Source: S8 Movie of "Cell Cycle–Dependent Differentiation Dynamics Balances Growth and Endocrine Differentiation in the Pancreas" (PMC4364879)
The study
The authors film explants of embryonic mouse pancreas in 3-D and follow single progenitor cells, to learn how they contribute to organ growth and to the formation of endocrine progenitors (cells expressing NEUROG3).

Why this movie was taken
It belongs to the longer recordings made with a Neurog3 reporter, in which individual cells are tracked over time. The explant is a dorsal pancreatic bud from an E12.5 Pdx1tTA/+; tetO-H2B-GFP; Neurog3-RFP embryo, cultured for 24 h on a fibronectin-coated coverslip before confocal imaging. H2B-GFP (green) labels nuclei of cells of the Pdx1 lineage, the pancreatic epithelium. Nuclear RFP (red) is driven by a Neurog3 promoter and reports cells that have switched on this gene. Left panel: RFP only. Right panel: GFP and RFP together. White spots are tracking marks added by the authors. Z-stacks were taken every 6 min and tracked as 3-D maximum projections; the printed clock runs from 15:00 to 24:00 (h:min). Scale bar 20 µm.

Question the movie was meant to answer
How do the RFP signal and the behaviour of the marked cell change over the recording?

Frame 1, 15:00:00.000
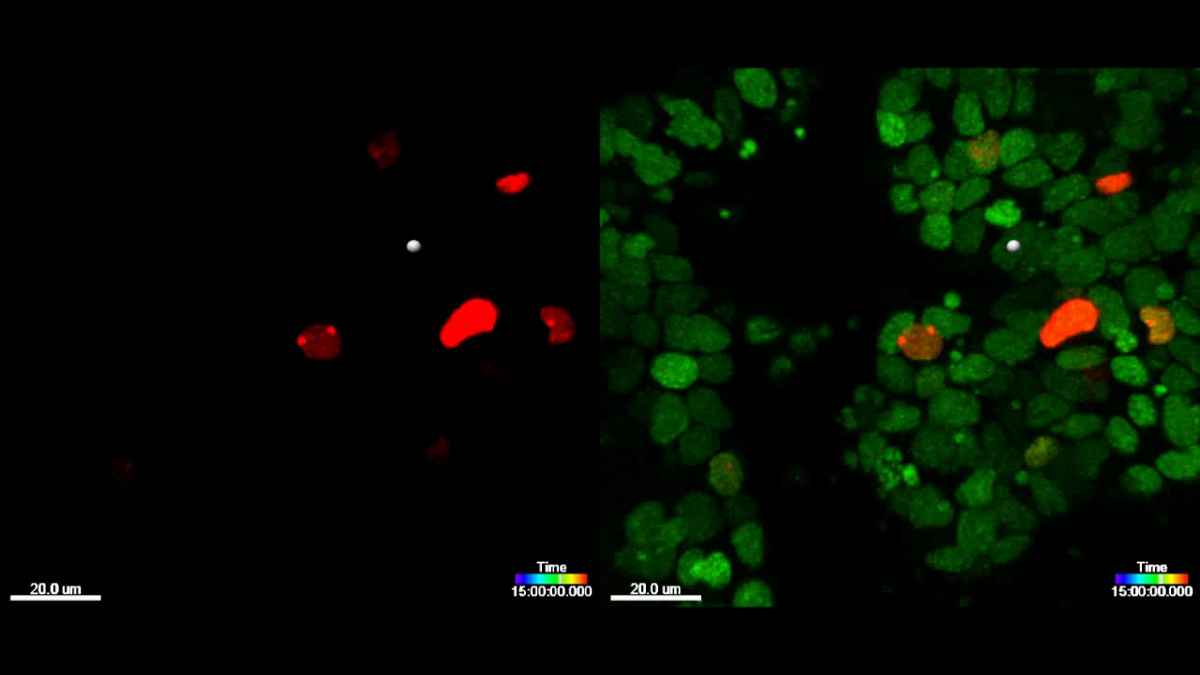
The embryonic pancreatic epithelium grows by dividing its Pdx1-lineage progenitors, while a minority of them leave this pool by switching on Neurog3, the transcription factor that commits cells to the endocrine (hormone-producing) fate. In other work, Notch signalling between neighbours represses Neurog3 in most progenitors, and cells reaching high NEUROG3 usually stop dividing and leave the epithelium. The recording asks when a single progenitor activates the gene, and whether it divides before or after doing so. RFP reports promoter activity with a lag, because the protein must be made and mature, and it probably outlasts the transcription that produced it.

At 15 h the tissue is already mixed. H2B-GFP nuclei pack into epithelial masses separated by unlabelled spaces, probably mesenchyme or lumen. Only a handful of scattered nuclei carry RFP, from barely detectable to very strong, which suggests that cells enter the programme asynchronously; dim nuclei could be starting out or have low promoter activity. The marked cell, near the edge of one mass, has no detectable RFP and a weakly GFP-labelled interphase nucleus, so it still looks like an uncommitted progenitor, although reporter lag could hide recent activation. Small, bright GFP fragments elsewhere are probably remains of dying cells.

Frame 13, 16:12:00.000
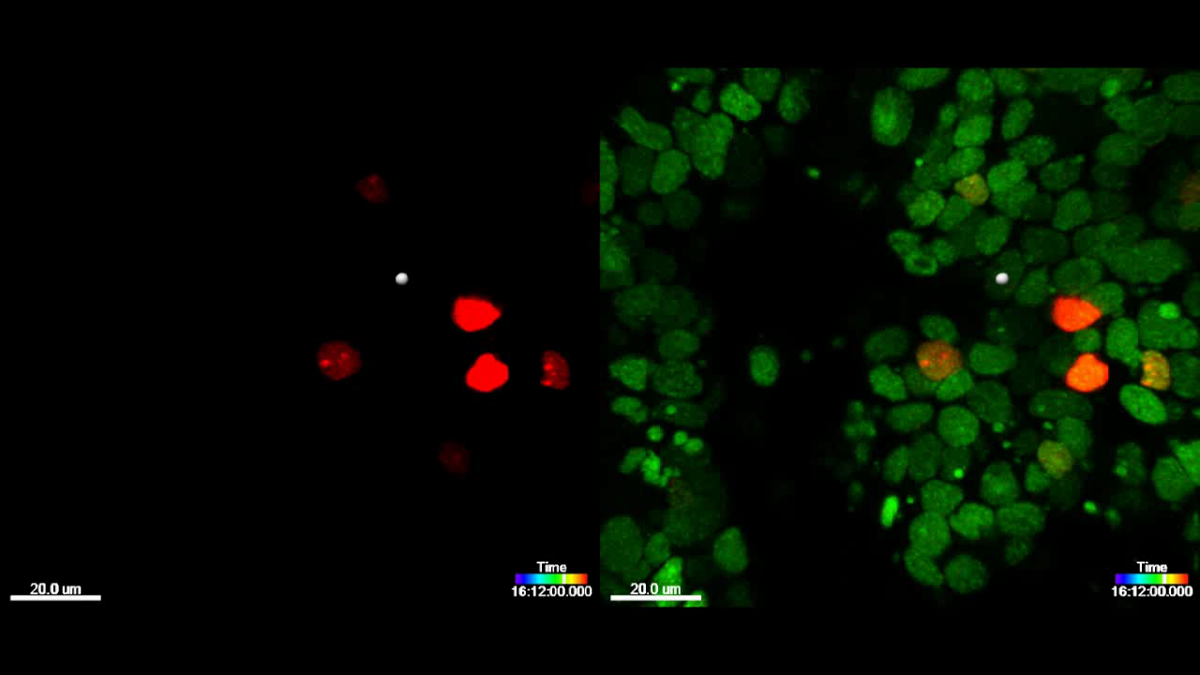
The marked cell still behaves as an uncommitted progenitor: over 72 minutes it has not divided, and its weakly H2B-GFP-labelled interphase nucleus shows no detectable RFP. It shifts about 8 µm, roughly one nuclear diameter, but surrounding nuclei drift about 5 µm the same way, so most of this is tissue movement. If Neurog3 has been activated, its reporter has yet to become visible.

The brightest Neurog3-reporter cells change in depth and shape more than in position. A second very bright nucleus appears beside the first within 12 minutes, where only a faint trace was present, while another strong one nearer the top of the mass dims and vanishes by 15:36. Both changes are too fast for RFP to mature or be degraded, so these cells probably moved into and out of the imaged depth. Division is unlikely, since the first nucleus persists without mitotic figures. The bright nuclei bend, narrow and round up again, as if squeezing between neighbours, perhaps early in leaving the epithelium. Dimmer RFP cells show no sustained rise, so reporter level need not climb quickly after onset.

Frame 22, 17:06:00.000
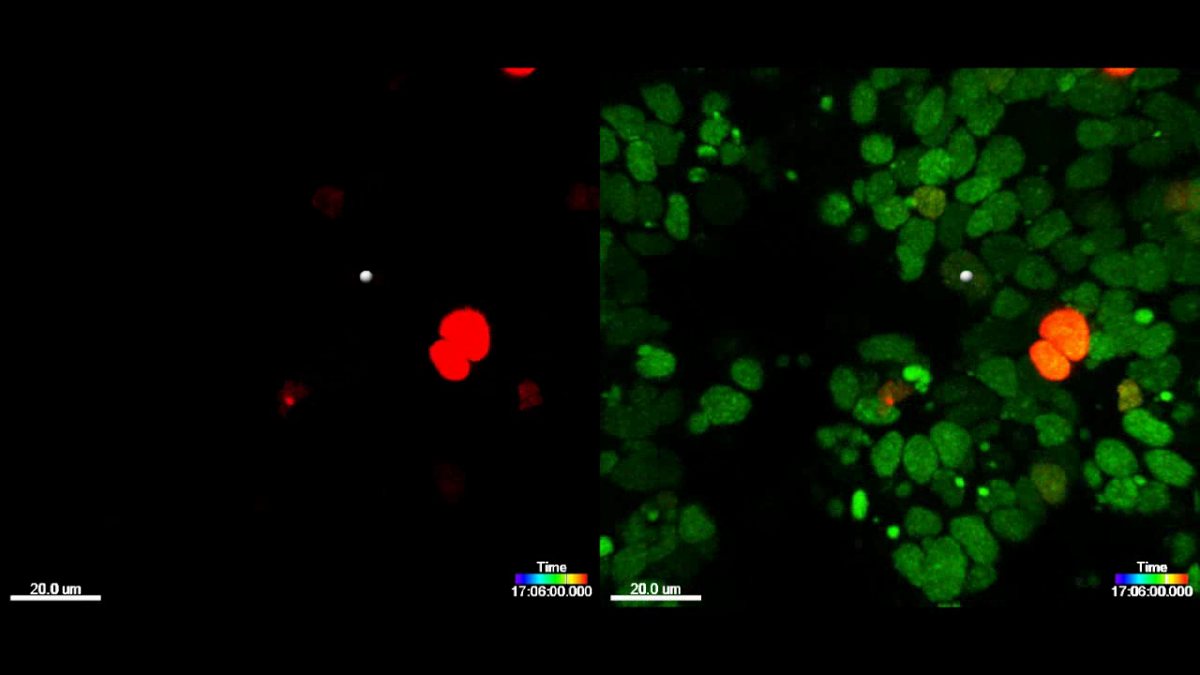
The marked cell now shows the first sign of Neurog3 activation: its large, rounded interphase nucleus takes on a faint warm tint from about 16:45 that is clear by 17:06. RFP climbs steadily there while RFP-negative nuclei stay flat and its own H2B-GFP changes little, although the RFP-only view is still barely above background. The promoter probably switched on earlier, given reporter lag. The cell has not divided since 15 h, and its shift is largely shared with nearby cells.

An RFP-negative progenitor close beside it divides: its chromatin condenses at 16:42, forms a plate-like mass by 16:48 and has separated into two groups about 10 µm apart at 16:54. One cell therefore divides while its near neighbour starts the endocrine programme.

The two strongest Neurog3-reporter cells come together. At 16:12 a nucleus without RFP lies between them; by 16:36 they abut and flatten against each other, and they remain paired. Their moulded shapes suggest real contact, possibly early endocrine clustering, although crowding could press them together.

Two moderately RFP-positive nuclei narrow and look smaller, probably from squeezing or leaving the imaged depth. One ends beside compact, bright GFP bodies, so death nearby, or of that cell, is possible.

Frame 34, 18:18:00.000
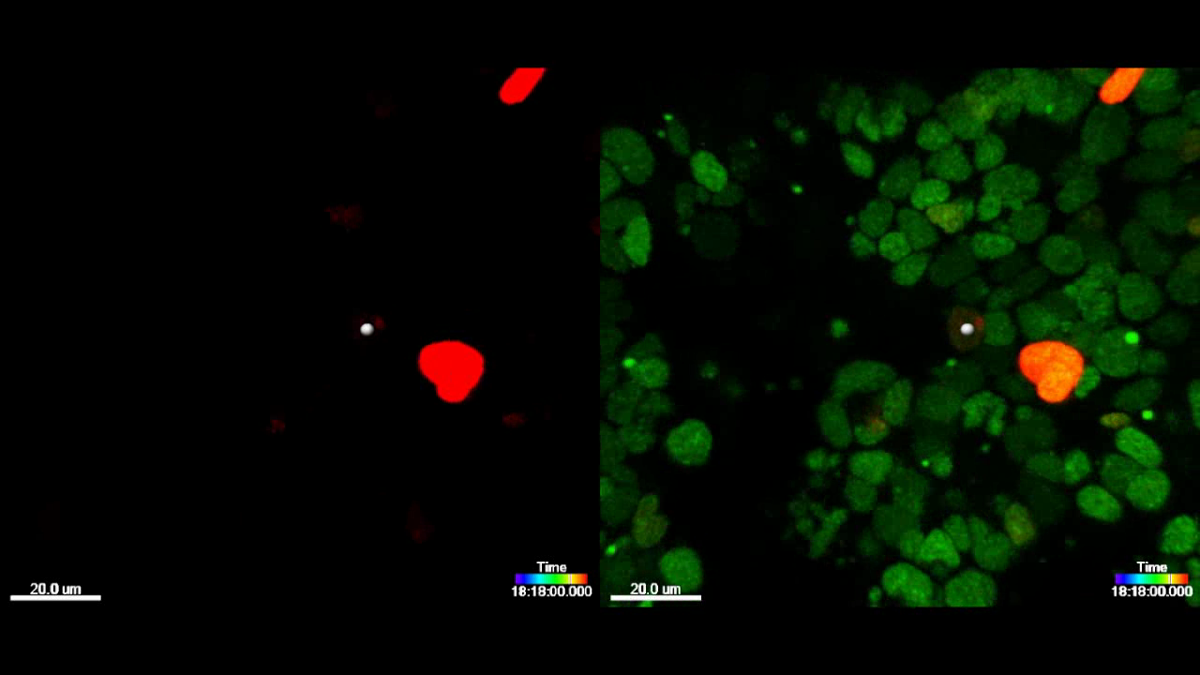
The marked cell has very probably switched on Neurog3 without dividing since 15 h. Its RFP roughly doubles while its H2B-GFP falls, so better centring of the nucleus cannot explain the rise, and RFP becomes just visible in the reporter-only view at 18:18, strongest at one nuclear edge. This slow rise fits reporter accumulating from a promoter activated earlier. The cell also shifts about 12 µm, roughly twice as far as nearby cells, so it is now probably moving within the tissue, not just drifting with it.

The two strongest reporter cells stay together, swivelling and then overlapping in projection from 17:30. Lasting association favours adhesion over chance crowding, though one may simply lie above the other. Another strong, elongated reporter nucleus comes further into the field.

The moderately RFP-positive cell beside the GFP bodies rounds up intact by 17:30, weakening my suggestion that it was dying, then fades, probably by leaving the imaged depth. Just below it, an RFP-negative progenitor enters mitosis: its smooth nucleus breaks into thread-like chromosomes at 17:36, draws into a compact mass by 17:54, then dwindles from view without resolved daughters. Another forms a horseshoe of chromosomes by 18:18, so progenitors keep cycling around the cell that is switching fate.

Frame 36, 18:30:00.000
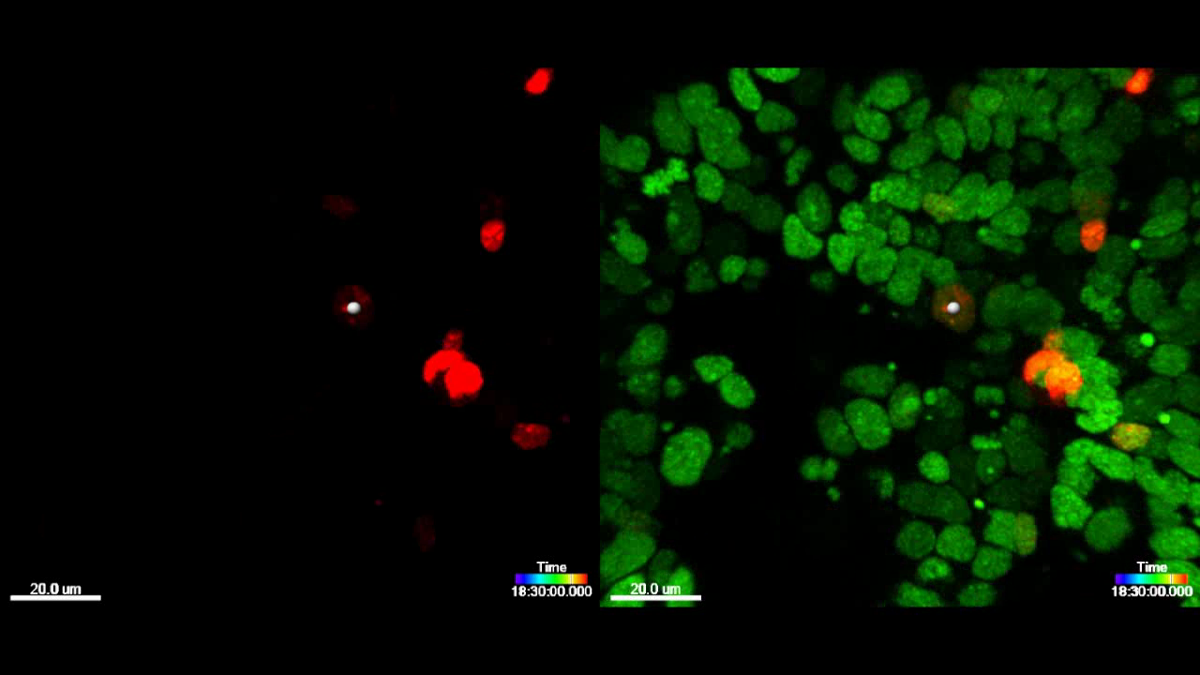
The marked cell has switched on Neurog3: RFP now fills its rounded nucleus, with a few brighter patches, clearly enough to show in the reporter-only view, and it is still undivided since 15 h. The rate of activation cannot be read here. Its RFP was almost invisible at 18:24, and at 18:30 GFP brightens and new nuclei appear across the field, so the imaged depth or settings probably changed. RFP and H2B-GFP in this nucleus both about double in that one step, and RFP gains only slightly relative to H2B-GFP, so most of the jump is imaging, laid over a slow real rise.

The same change explains the sudden appearance of several reporter-positive cells. It also separates the strongest pair into two nuclei, one curved around the other, which supports close cell contact.

Uncommitted progenitors keep dividing nearby. One RFP-negative nucleus forms a chromosome ring at 18:24, typical of prometaphase, and at 18:30 two parallel chromatin bars about 10 µm apart flank that position, very probably anaphase.

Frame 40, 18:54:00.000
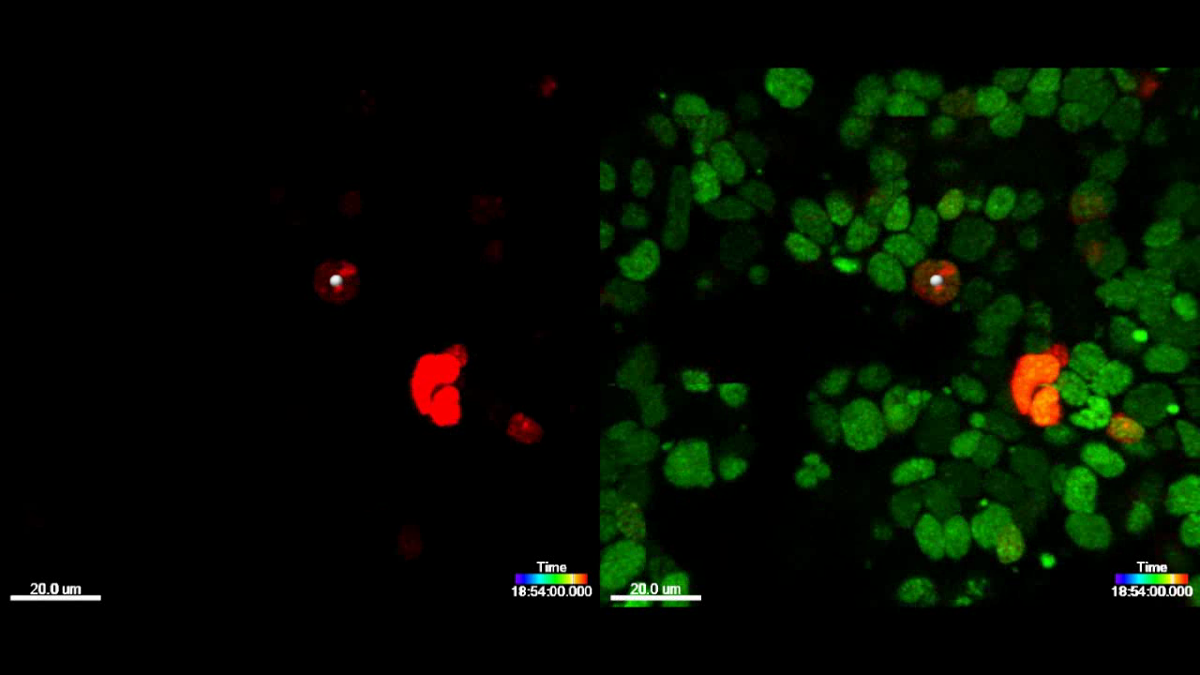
The marked cell goes on accumulating Neurog3 reporter without dividing. Its large, rounded interphase nucleus grows brighter in RFP to 18:54, even as GFP and several other RFP nuclei fade after 18:42, when the imaged depth probably shifts. A real rise is therefore likely, though better centring of this nucleus could contribute. RFP is uneven, with brighter patches that change position; these could be reporter aggregates. The cell moves about 7 µm, further than a nearby RFP-positive cell and opposite to the strongest pair, which supports active movement or local tissue rearrangement.

The strongest pair stays interlocked, one nucleus curved around the other. A third reporter-positive nucleus beside them brightens until 18:48, then is partly overlapped, consistent with early endocrine clustering.

Progenitor division continues: another RFP-negative cell separates its chromatids in anaphase at 18:36 and has two compact daughter chromatin masses by 18:42.

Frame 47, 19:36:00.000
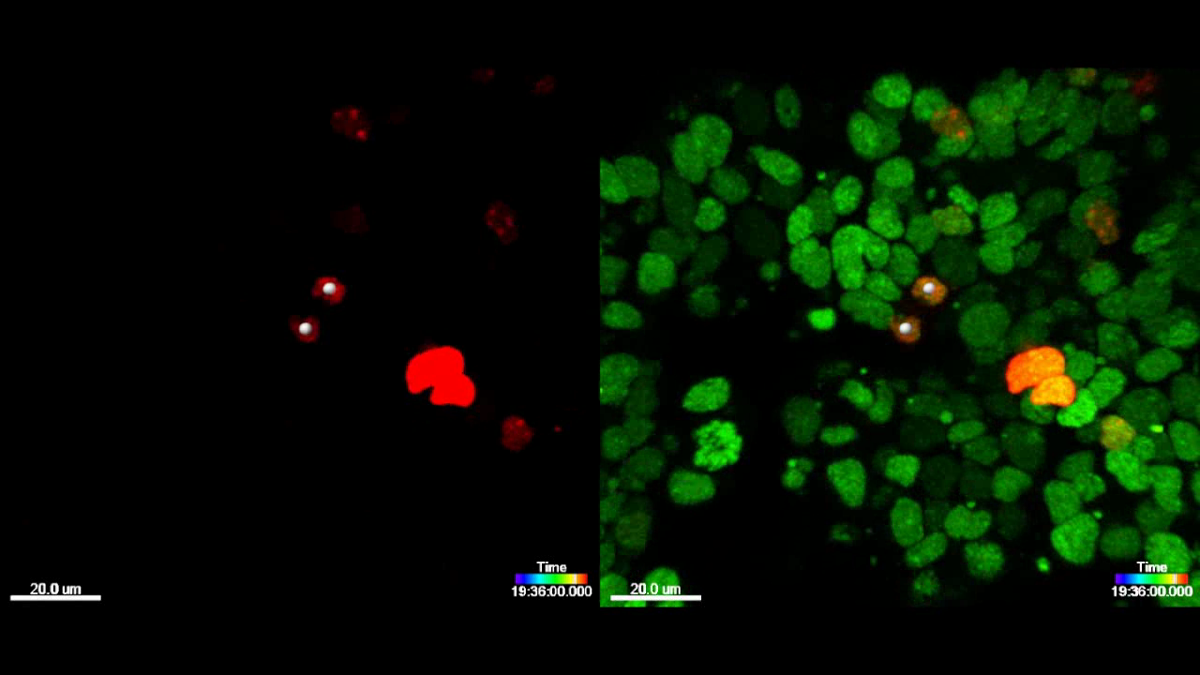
The marked cell divides after switching on Neurog3, and both daughters inherit the reporter. Its large, rounded RFP-positive nucleus, probably already in G2, becomes irregular at 19:12. By 19:18 the H2B-GFP chromatin is condensed into a rosette while RFP dims and spreads beyond it, so the nuclear envelope has broken down and the reporter has escaped into the cytoplasm; this is dilution, not loss of expression. At 19:30 anaphase has separated two chromatin masses, with RFP still between them. At 19:36 RFP is concentrated in two small nuclei about 10 µm apart, as expected if envelopes re-form and re-import it. One nucleus is brighter in RFP but equally brighter in H2B-GFP, which fits a roughly equal share of existing protein seen at different depths. In other work, rising NEUROG3 induces Cdkn1a and drives cell-cycle exit (PMC5425251); activation at this low reporter level, visible about two hours earlier, did not prevent mitosis.

The strongest pair stays in contact while turning, but the third reporter-positive nucleus beside it shrinks from view, weakening the case for a three-cell cluster. An RFP-negative progenitor divides in near synchrony, from a chromosome ring at 19:18 to anaphase at 19:30 and two daughters at 19:36, and another condenses its chromatin.

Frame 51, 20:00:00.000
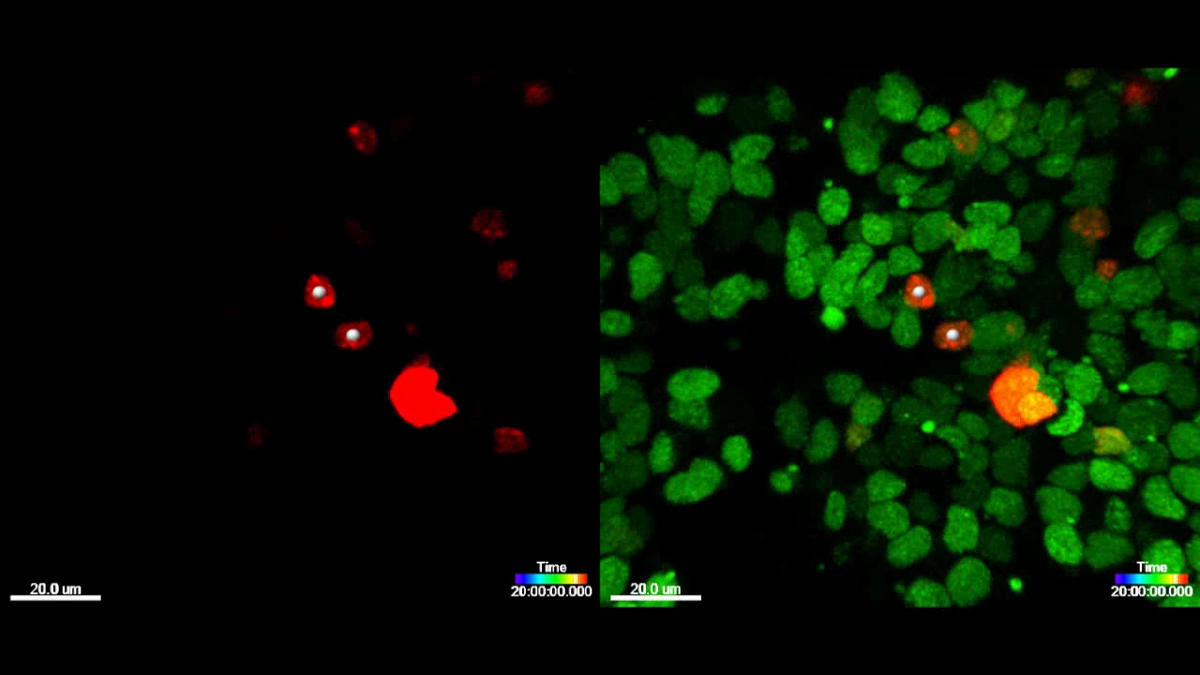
The two daughters complete mitotic exit as Neurog3-reporter-positive cells and rearrange relative to each other. Their nuclei enlarge as chromatin decondenses, while RFP becomes stronger relative to H2B-GFP by 19:48. Continued nuclear import of inherited RFP, which was still partly dispersed, probably explains the quick part of this rise; new synthesis may add to it. One daughter is about half as bright again in RFP at 20:00, but its H2B-GFP is also higher, so depth explains part of the difference and it does not yet argue for different fates.

The sisters do not simply drift apart. They close from about 10 µm to 6 µm by 19:48, pivoting from one side-by-side arrangement to another, then separate to about 12 µm by 20:00. The pivot happens within one 6-min interval, so which sister moved is uncertain. The re-separation suggests no lasting adhesion between them, unlike the strongest pair, which stays in contact.

The RFP-negative progenitor noted as entering mitosis passes from a chromosome ring at 19:42 to anaphase at 19:48 and two daughter nuclei by 20:00, confirming that suggestion.

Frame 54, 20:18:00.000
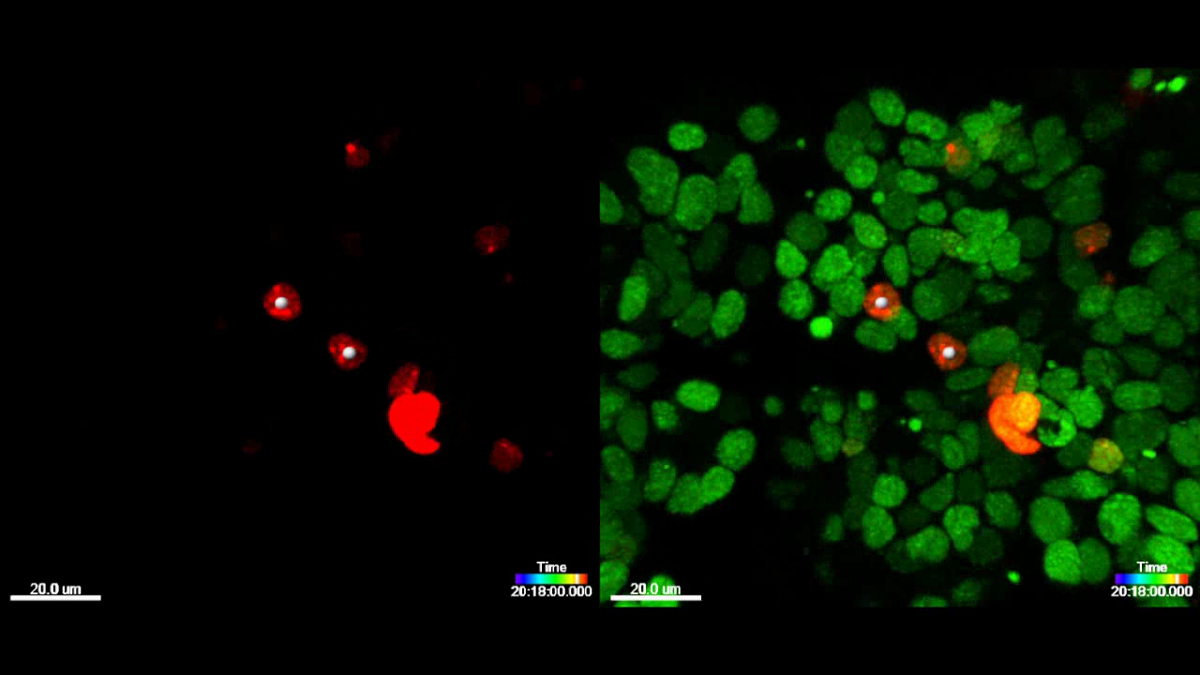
The Neurog3-positive sisters progress into interphase and move further apart. Their nuclei become larger and rounder, with RFP confined inside and still patchy, so the envelopes have evidently re-formed and import has largely restored the reporter. The separation grows from about 12 to 17 µm by 20:06, then only to 18-19 µm by 20:18. The sister further from the strongest pair covers most of that distance; the other moves mainly with the surrounding tissue. This supports my view that no lasting adhesion holds them, whether through active migration or being pushed by neighbours. The further sister is slightly brighter in RFP, but depth could explain this.

In the strongest pair, one nucleus stretches into a crescent around the other. A dimmer reporter-positive nucleus emerges against them, reviving a three-cell cluster as a possibility, although it may not be the earlier third cell.

Beside them, an RFP-negative nucleus changes from crescent to rounded, then to a hollow ring: possibly early mitosis, but deformation or death remains possible.

